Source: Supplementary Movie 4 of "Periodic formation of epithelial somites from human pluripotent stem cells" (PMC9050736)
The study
The authors aggregate human induced pluripotent stem cells (201B7 line), treat them with signalling molecules and inhibitors (CHIR99021, bFGF, SB431542, DMH1) to induce presomitic mesoderm, and use the resulting organoids, called somitoids, as a culture model of human somite formation.

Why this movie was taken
To follow tissue shape and the activity of HES7, a core segmentation clock gene, in the same organoid. The cells carry a HES7 promoter-luciferase reporter; light output reports promoter activity. One somitoid is filmed from day 4 in medium with luciferin and 10% Matrigel on a luminescence microscope (10x objective). Left: bright field. Middle: bright field merged with the reporter in green. Right: reporter alone in false colour, from dark blue/purple (low) to yellow/white (high). The clock (hours:minutes) runs from 00:00 (day 4) to 59:58 (day 6), about 10 min per frame. Filming was paused a few times to reposition the sample, so jumps are not biological. Black arrows are the authors' marks for a new somite boundary. No scale is given in the frames.

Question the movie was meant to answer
Where and when is the HES7 reporter active in the organoid, and how, if at all, does its activity relate in time to changes in tissue shape?

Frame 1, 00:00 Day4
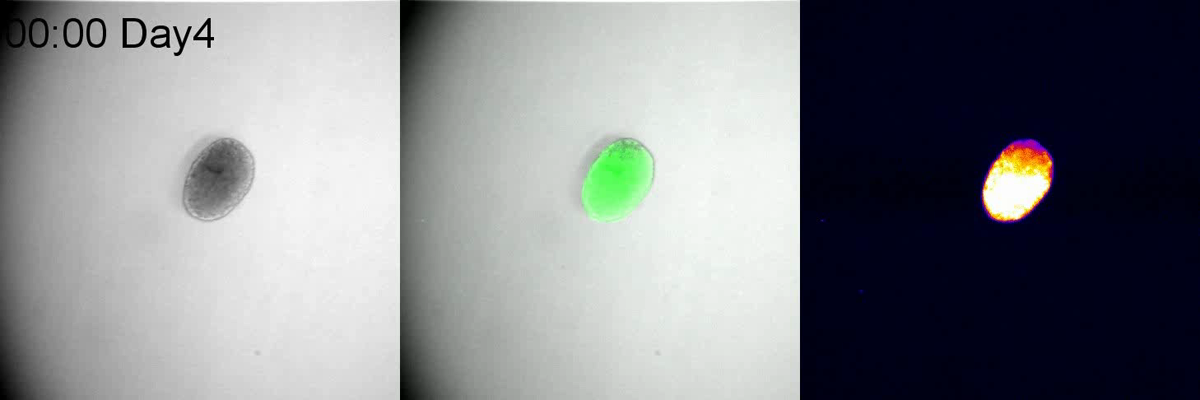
The somitoid is a ball of human iPSC-derived cells pushed toward presomitic mesoderm, the tissue that the vertebrate embryo cuts into somites. In such cells, HES7 protein represses its own promoter and is quickly degraded, so transcription rises and falls, with a period of about five hours in other human cultures. In embryos, Notch signalling helps neighbouring cells keep in step, while FGF and WNT, high in the tail, hold cells immature. As cells leave that influence anteriorly, oscillation slows and stops, and they epithelialise into somites. The film asks whether this tissue, without a whole embryo around it, links clock pulses to boundary formation.

At day 4 the somitoid has already broken symmetry. It is a smooth, slightly elongated ovoid with no visible somite clefts, yet HES7 promoter activity is strong through most of the tissue and falls off toward one pole. The dim pole is probably the prospective anterior, where cells may be leaving the presomitic state, and the bright remainder would be posterior-like. Alternatively, the gradient could be one phase of a travelling wave, or partly reflect thinner tissue at that end; a single frame cannot separate these. The display is saturated in the brightest region, hiding finer differences there.

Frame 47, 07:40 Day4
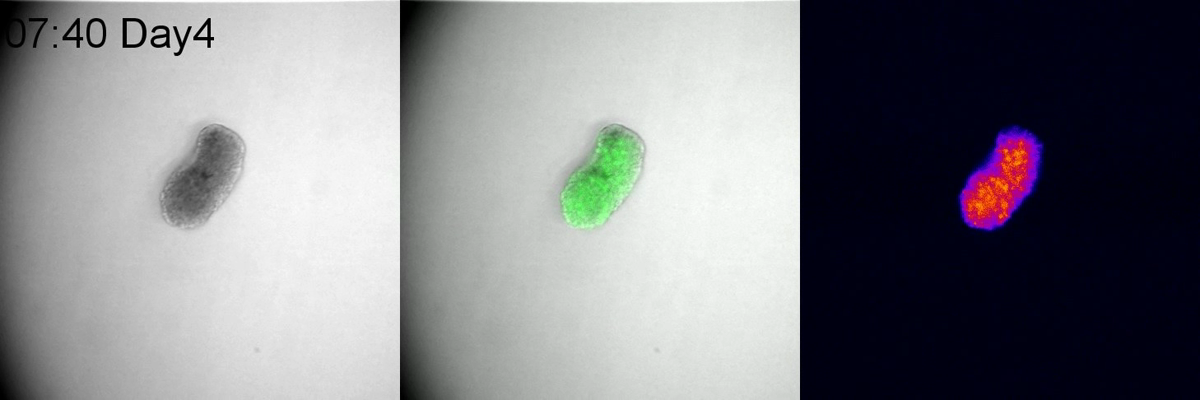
The somitoid's cells are running the segmentation clock as a coordinated wave, not pulsing all at once. HES7 promoter activity was strong in one pole, shifted to the opposite pole by 01:20, and faded tissue-wide by 02:30. It restarted in the first pole by 03:50, spread along the axis by 05:10 and 06:20, and is low again at 07:40. Matching phases recur about 5 h apart, as in other human presomitic cultures, consistent with delayed HES7 self-repression. In embryos such waves run posterior to anterior, so the starting pole is probably posterior-like. The dim pole at 00:00 was therefore largely a wave phase, not lost expression.

The second wave leaves the far tip dim where the first lit it, perhaps because cells there are leaving the oscillating state. Meanwhile the tissue elongates and one flank indents. This may reflect uneven growth or cell rearrangement; it is not yet a clear somite boundary.

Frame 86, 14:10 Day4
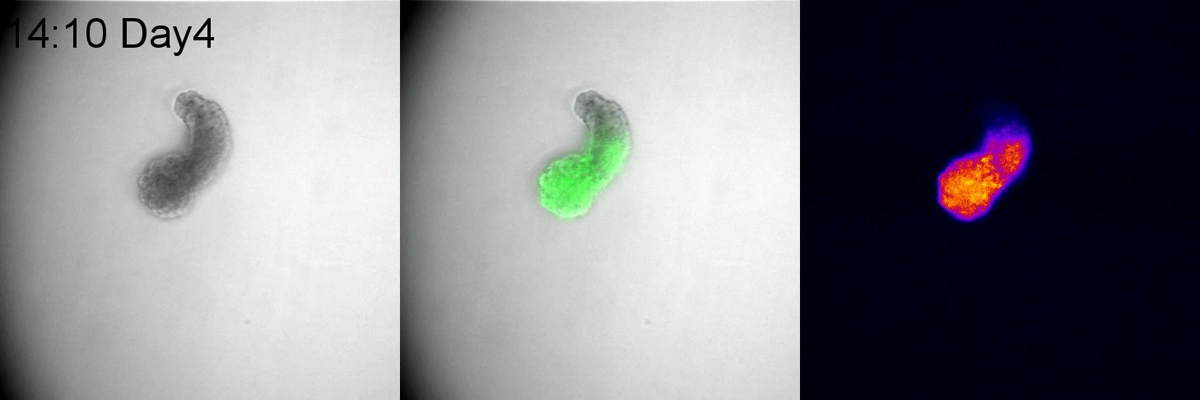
The somitoid's clock keeps cycling, but its cells are now split into an oscillating domain and a very weak one, and the first somite boundary is marked in the weak part. A third HES7 wave starts in the broad pole by 08:40 and spreads along the axis by 09:50. By 11:00-12:00 the broad pole is fading while the mid-region stays active, and activity is low throughout near 13:00. The pole is already rising again at 13:40 and clearly active at 14:10, about 5 h after the third wave began, so the rhythm is holding.

The wave now stops short of the narrow tip, which stays nearly dark through the whole cycle. This strengthens the idea that those cells have left the presomitic state, and that the tip is anterior-like, probably as FGF/WNT signalling falls there; thin tissue alone would not explain the loss, since the tip lit earlier.

That end is also where shape changes most: it lengthens, narrows and curls into a rounded knob. The authors' arrow at 13:10 marks the shallow groove behind the knob as a new boundary, about 2.5 h after the third wave peaked in the nearest oscillating cells, as they reach their low. One boundary cannot yet show a link to the pulses.

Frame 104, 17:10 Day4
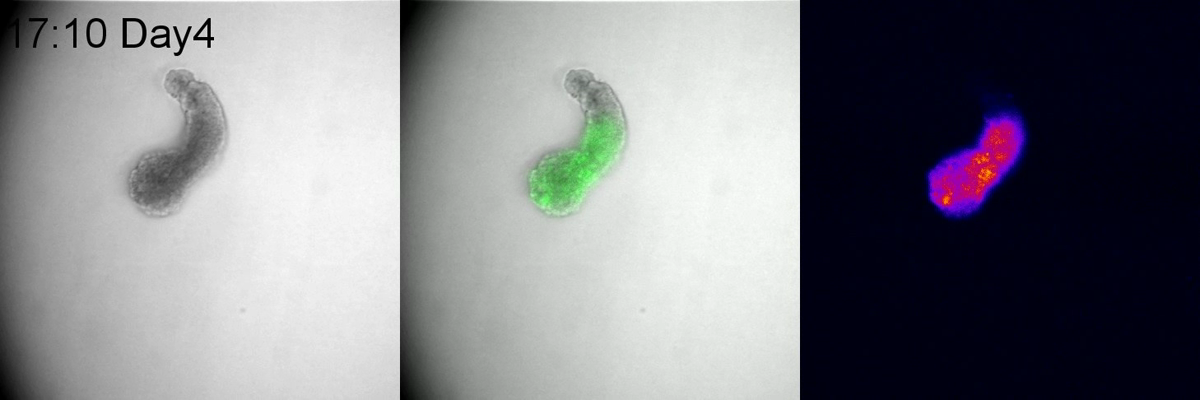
The somitoid's cells complete a fourth HES7 pulse, which stops at a sharper anterior limit. The broad pole is already strongly active at 14:10, the mid-region catches up and peaks around 15:10-15:40, and the broad pole fades first, leaving the anterior part of the active domain brighter at 16:40. By 17:10 that part has dimmed too. This order fits a posterior-to-anterior phase delay, with HES7 protein probably repressing its promoter again. The wave is not a perfect sweep: small clusters at the waist and in the broad pole stay bright, probably out of step with their neighbours.

Cells just ahead of the active domain lose most of their remaining signal as cells behind them rise, so they are probably dropping out of the clock, and the arrest front becomes more abrupt.

Beyond that front, the weakly active tissue narrows, and the boundary marked at 13:10 deepens into a clear groove around the terminal knob. The faint line first marked is thus becoming a real separation, probably as cells on either side compact and epithelialise. The groove now lies well anterior to the front, and no second boundary is marked yet in this cycle.

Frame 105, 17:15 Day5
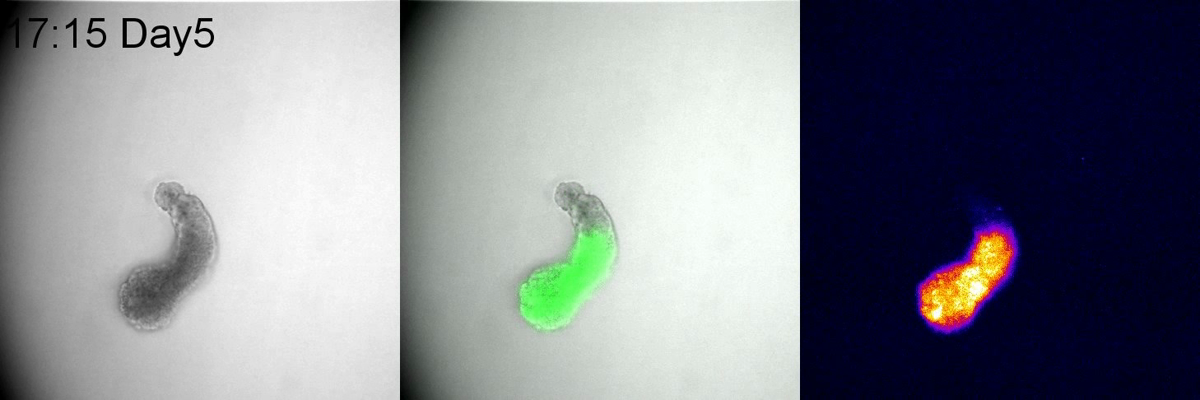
The somitoid's clock has not visibly moved on: its cells are still in the late, waning part of the fourth HES7 pulse. The day label changes, but the running clock advances only five minutes, and the same bright clusters at the waist and in the broad pole persist in an almost unchanged tissue shape. A day of cycling would hardly preserve that pattern. The apparent surge is therefore probably not promoter reactivation but a change in signal or display scaling at the repositioning break, since the background brightens too; levels should not be compared across it.

The brighter rendering does test the arrest front, which stays steep and in the same place, supporting a real difference in cell state. A faint haze anterior to it follows the tissue, with a few small spots, and is much stronger than the glow around the rest of the active domain. It may be residual HES7 transcription in some cells, though light scattered along the tissue is not excluded. The terminal knob and its groove are unchanged, with no new boundary.

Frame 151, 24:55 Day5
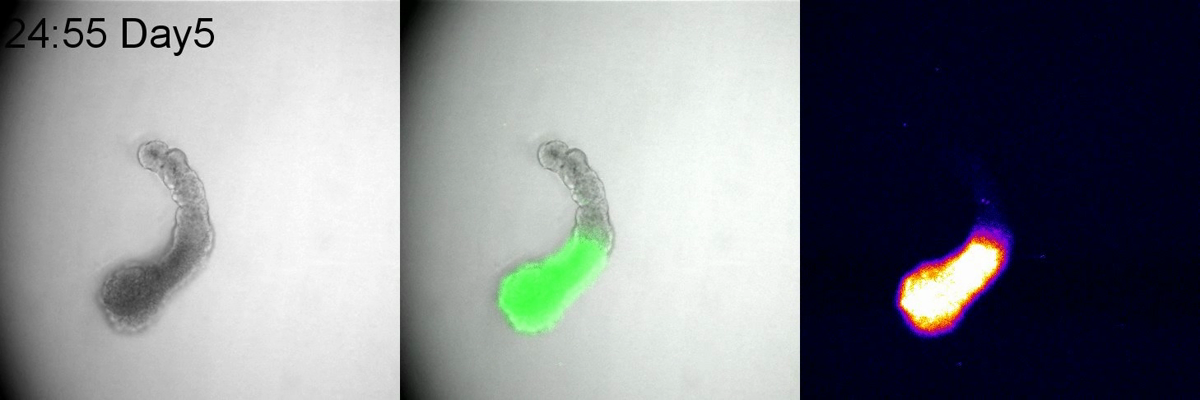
The somitoid's clock completes a fifth HES7 wave and starts a sixth, while two more somite boundaries are marked in tissue the waves no longer strongly enter. The second boundary is arrowed at 17:25, as the fourth pulse runs down. HES7 activity then rebuilds first in the broad posterior-like pole (18:35), fills the domain by 19:45, and lingers in its anterior part at 21:05 while the pole fades. The third boundary is arrowed at 22:15, as activity behind the front falls steeply. The tissue-wide low follows near 23:00, and full activation returns by 24:55, about 5 h after 19:45.

Boundaries at 13:10, 17:25 and 22:15 are 4-5 h apart, close to one per pulse. Each lies roughly one segment length anterior to the arrest front, and each follows the nearest local HES7 peak by about 1.5-2.5 h, never during a rise.

By 24:55 these clefts are clear and the anterior tissue is a chain of rounded blocks, probably epithelialising, as in embryonic somites. The front moves posteriorly through the tissue as the chain grows, yet the active domain keeps its length, so growth or rearrangement probably replenishes it.

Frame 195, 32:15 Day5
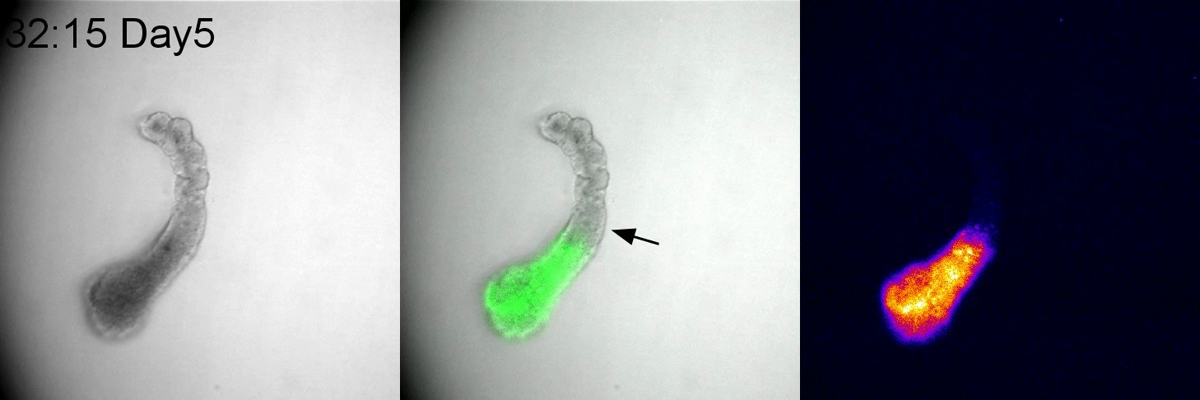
The somitoid's clock and its segmentation now appear coupled at about one boundary per HES7 cycle. The sixth wave peaks near 25:15 and fades first in the broad pole while lingering anteriorly at 26:05; the fourth boundary is arrowed at 26:45, during the fall. The seventh fills the domain at 29:45, stays strongest anteriorly at 31:05, and is falling when the fifth boundary is arrowed at 31:45. Arrows at 22:15, 26:45 and 31:45 are thus 4.5-5 h apart, each just ahead of the front as the wave wanes there. Each new site lies more posterior in the tissue, though the latest cleft is still faint.

The segmented chain grows while the active domain roughly keeps its length, so cells probably leave it anteriorly, as FGF/WNT influence fails, about as fast as growth replaces them. The delay from pole to front is shrinking, from about an hour in the first waves to about 20-30 minutes now. The timing is correlation, not proof that the clock places boundaries.

A patch in the broad pole stays fairly bright at 27:25 and 32:15, so some cells are probably out of phase, or oscillate around a higher baseline.

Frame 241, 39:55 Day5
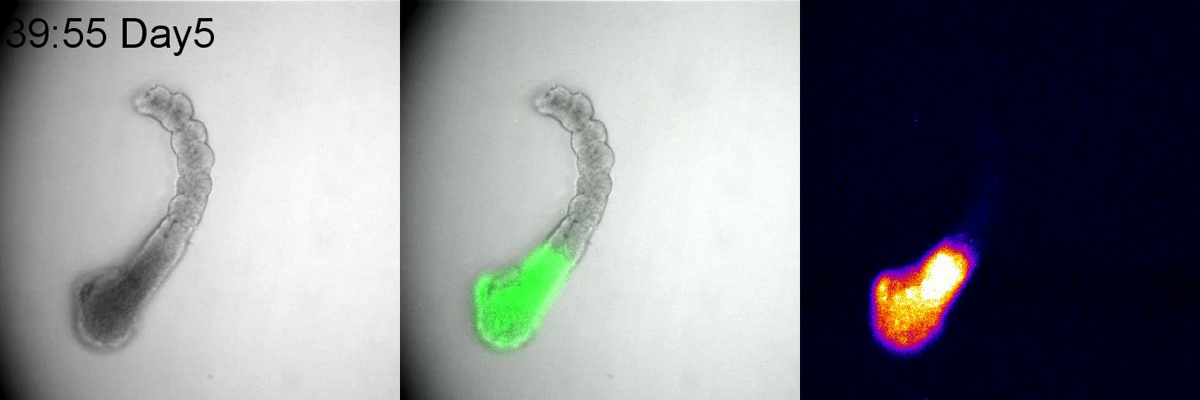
The somitoid's clock and segmentation stay coupled, but the boundary's phase is not fixed. HES7 promoter activity bottoms out near 33:05, peaks near 35:35, falls to another low near 38:15 and has rebounded by 39:55, so the roughly 5 h rhythm holds. The sixth boundary is arrowed at 35:55, about 4 h 10 min after the fifth, just ahead of the arrest front and while cells behind it are still almost at their peak. Earlier boundaries came one to two and a half hours after the local peak, so one per cycle fits better than one fixed phase.

Each pulse is now strongest just behind the front, while the broad pole is dimmer. In zebrafish embryos, oscillations slow and often rise in intensity before arrest (PMC11643631). The order is changing too: after the 38:15 low, activity recovers first in the neck, a short way behind the front, ahead of both the front's edge and the pole's far end.

Ahead of the front, the segments round up and the cleft marked at 31:45 sharpens, probably as its cells epithelialise; the newest cleft remains faint. The active domain roughly keeps its length as the chain extends.

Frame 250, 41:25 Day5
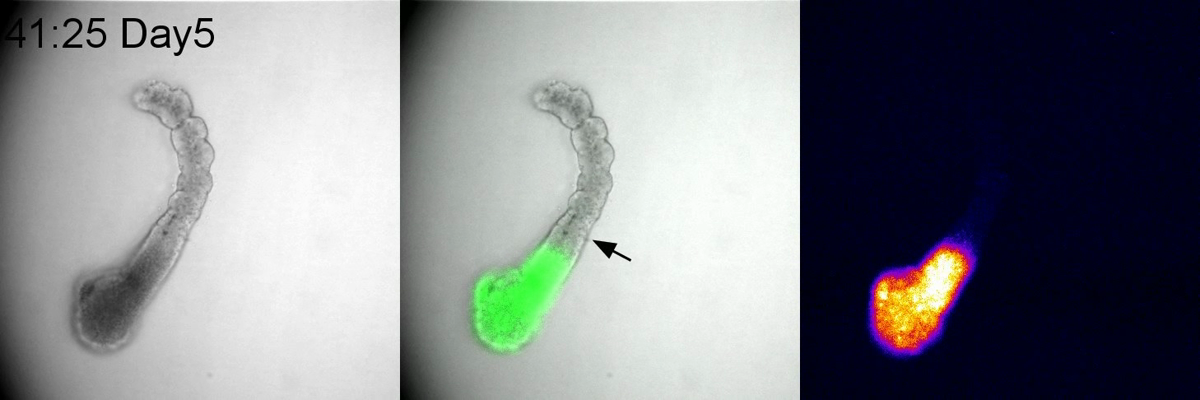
The somitoid's cells take a ninth HES7 pulse through its maximum as a seventh boundary is marked. HES7 promoter activity just behind the arrest front holds a saturated plateau until about 40:35, then begins to ease, while the broad pole stays active and becomes slightly brighter. The anterior cells are therefore the first to decline this time, the reverse of earlier waves. The pole's cells are probably lagging or partly desynchronised, though saturation hides the exact peak.

The arrow first shows at 40:55, 5 h after the sixth and a short way ahead of the front, which barely moves. Signal behind it is still high and only starting to fall, as at the sixth, so these boundaries appear near peak or early decline, not at the trough. The tissue flank there is almost straight, so the cells have probably only begun to separate and epithelialise; clefts further anterior are deeper, consistent with older segments maturing first.

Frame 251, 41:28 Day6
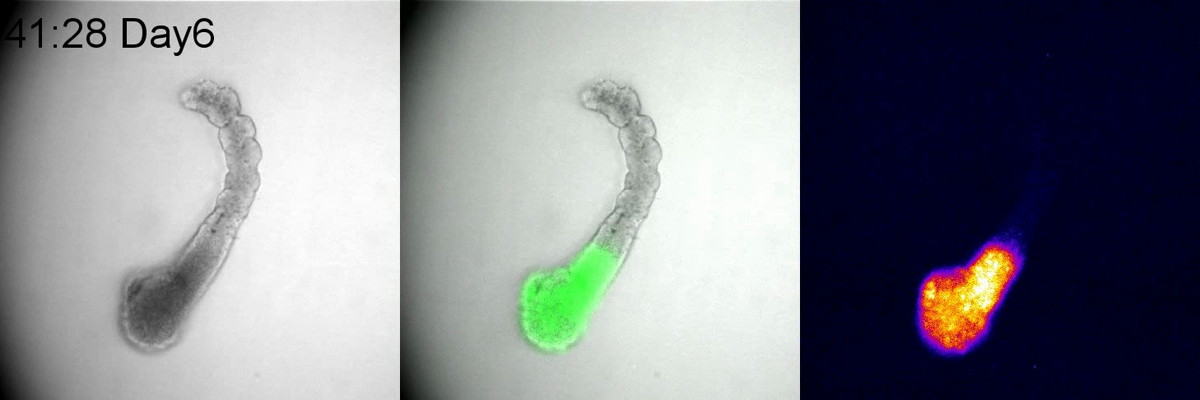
The somitoid is in essentially the same state: still in the early decline of its ninth HES7 pulse, with the same segments. Filming was paused and the sample moved, and the clock advances only three minutes as the day label changes. The same bright clusters persist in the broad pole and behind the arrest front, so the cells have not run through a hidden cycle.

HES7 promoter activity still peaks just behind the front, but the saturated area there has shrunk and the pole is slightly dimmer too. The anterior loss fits the decline already under way, probably HES7 protein repressing its promoter. However, three minutes is short against a 5 h cycle and the dimming is widespread, so part of it is probably due to repositioning. The front holds its place in the tissue, and the seventh boundary, no longer arrowed, has not visibly deepened, consistent with cleft formation taking hours.

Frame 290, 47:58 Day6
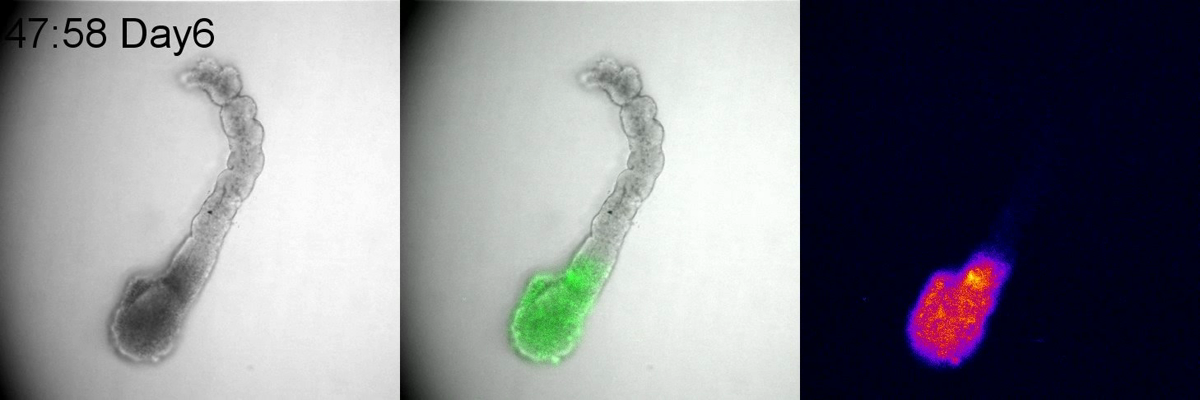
The somitoid completes a tenth HES7 pulse and gains an eighth boundary, so one boundary per roughly 5 h cycle still holds. HES7 promoter activity falls throughout by 42:28. It recovers first in the neck, a short way behind the arrest front, from about 43:00; the broad pole is at its dimmest near 43:38 and the front's own edge recovers slightly later still. The neck is saturated at 44:48-45:48, the pole catches up at 45:48-46:48, and both are low at 47:58 apart from a small cluster in the neck. The pulse thus starts in the neck and spreads both forward to the front and back toward the pole. The pole's lead over the neck had shrunk steadily in earlier cycles before turning into this lag, so these cells probably now cycle on different schedules.

The arrow appears at 45:48, about 4 h 50 min after the seventh, just ahead of the front and near the local peak. The seventh boundary, almost flat at 41:28, has become a visible notch beside a rounding segment, consistent with gradual epithelialisation. The active neck shortens slightly, so cells are probably still leaving the clock.

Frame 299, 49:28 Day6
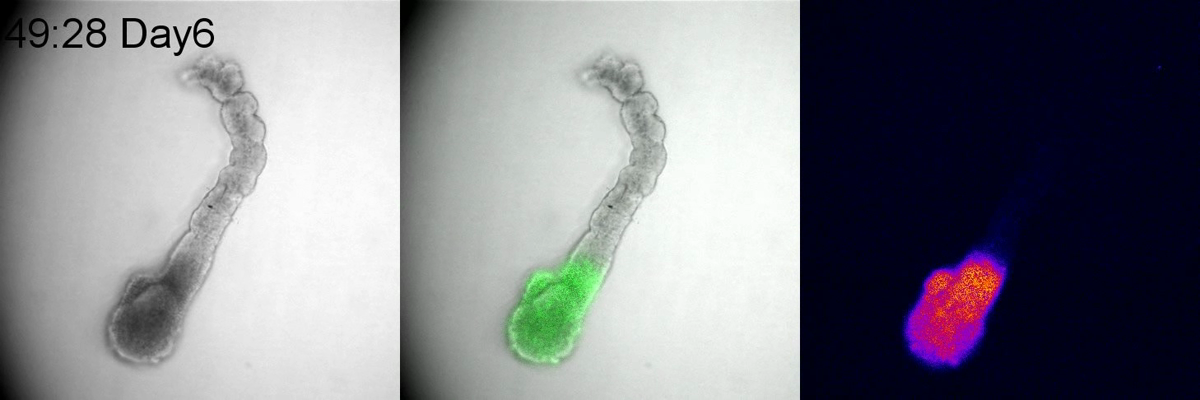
The somitoid's cells begin an eleventh HES7 pulse in the neck, just behind the arrest front, while most of the broad pole is still shutting down. From 47:58 to 49:08, HES7 promoter activity there grows from a small cluster into a wider zone spreading forward to the front and back toward the pole, as the pole's far end keeps dimming.

The same arrangement was present at 43:38, in the previous cycle, so this offset is a recurring phase difference: the pulse again starts in the neck, and the pole lags. Cells in the pole's shoulder, level with the neck, rise too, perhaps because cells at similar axial positions share a phase.

At 49:28 the active zone looks flatter, grainier and a little dimmer in both reporter views, with no such sign ten minutes earlier. This is probably a rendering change rather than promoter decline, because neck activity was climbing steadily up to then. The front holds, no new boundary is marked, and the segments barely change, consistent with cleft formation taking hours.

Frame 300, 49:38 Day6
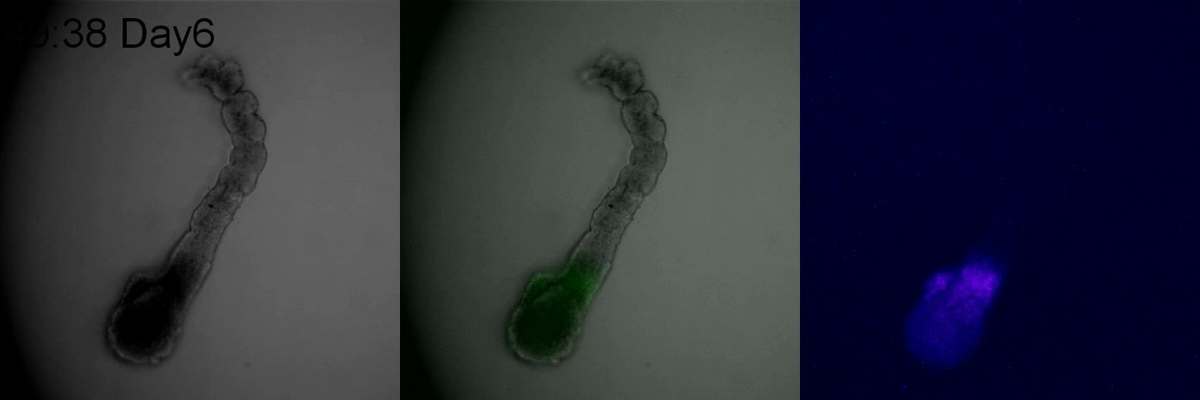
The somitoid has probably not changed state: its cells are still in the rising part of the eleventh HES7 pulse. The apparent collapse of reporter signal in ten minutes is not promoter shutdown, because the bright-field image and the clock digits darken in the same frame, and earlier pulses took an hour or more to fade. Levels therefore cannot be compared with 49:28.

The pattern within this frame is still informative. Although everything is dimmer, HES7 promoter activity is clearly highest in the cells just behind the arrest front and in the pole's shoulder, while the rest of the broad pole is weaker. This is the arrangement already present at 49:08, so the flatter look at 49:28 was probably not a biological levelling, and the front cells lead most of the pole in this cycle. The very weak signal anterior to the front can hardly be seen, which says nothing about those cells. The front and segments hold their positions, and no ninth boundary is marked.

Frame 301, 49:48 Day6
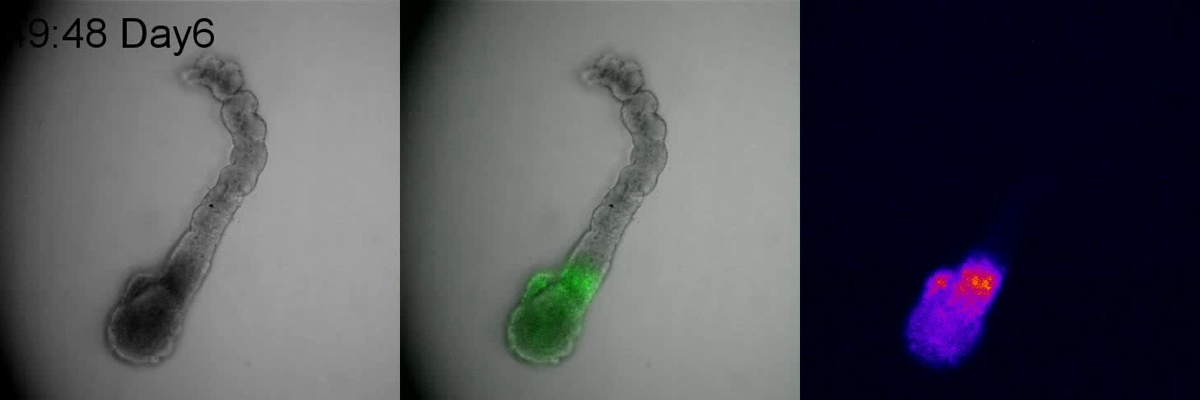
The somitoid's cells are still in the rising part of the eleventh HES7 pulse, and nothing biological has visibly changed in these ten minutes. The reporter brightens throughout the active domain, but the bright-field image partly recovers in the same frame, so this is probably the dimming at 49:38 being undone rather than a burst of transcription. That supports reading the earlier drop as an imaging or display effect.

HES7 promoter activity is graded: highest in a patch of cells just behind the arrest front, with a smaller peak in the pole's shoulder, and lower through the rest of the broad pole. The same arrangement at both brightness levels makes the front cells' lead over the pole more secure. The weak haze just anterior to the front is faintly visible again, so its absence at 49:38 was not loss of expression, though it could still be scattered light. The front and segments stay put, with no ninth boundary marked.

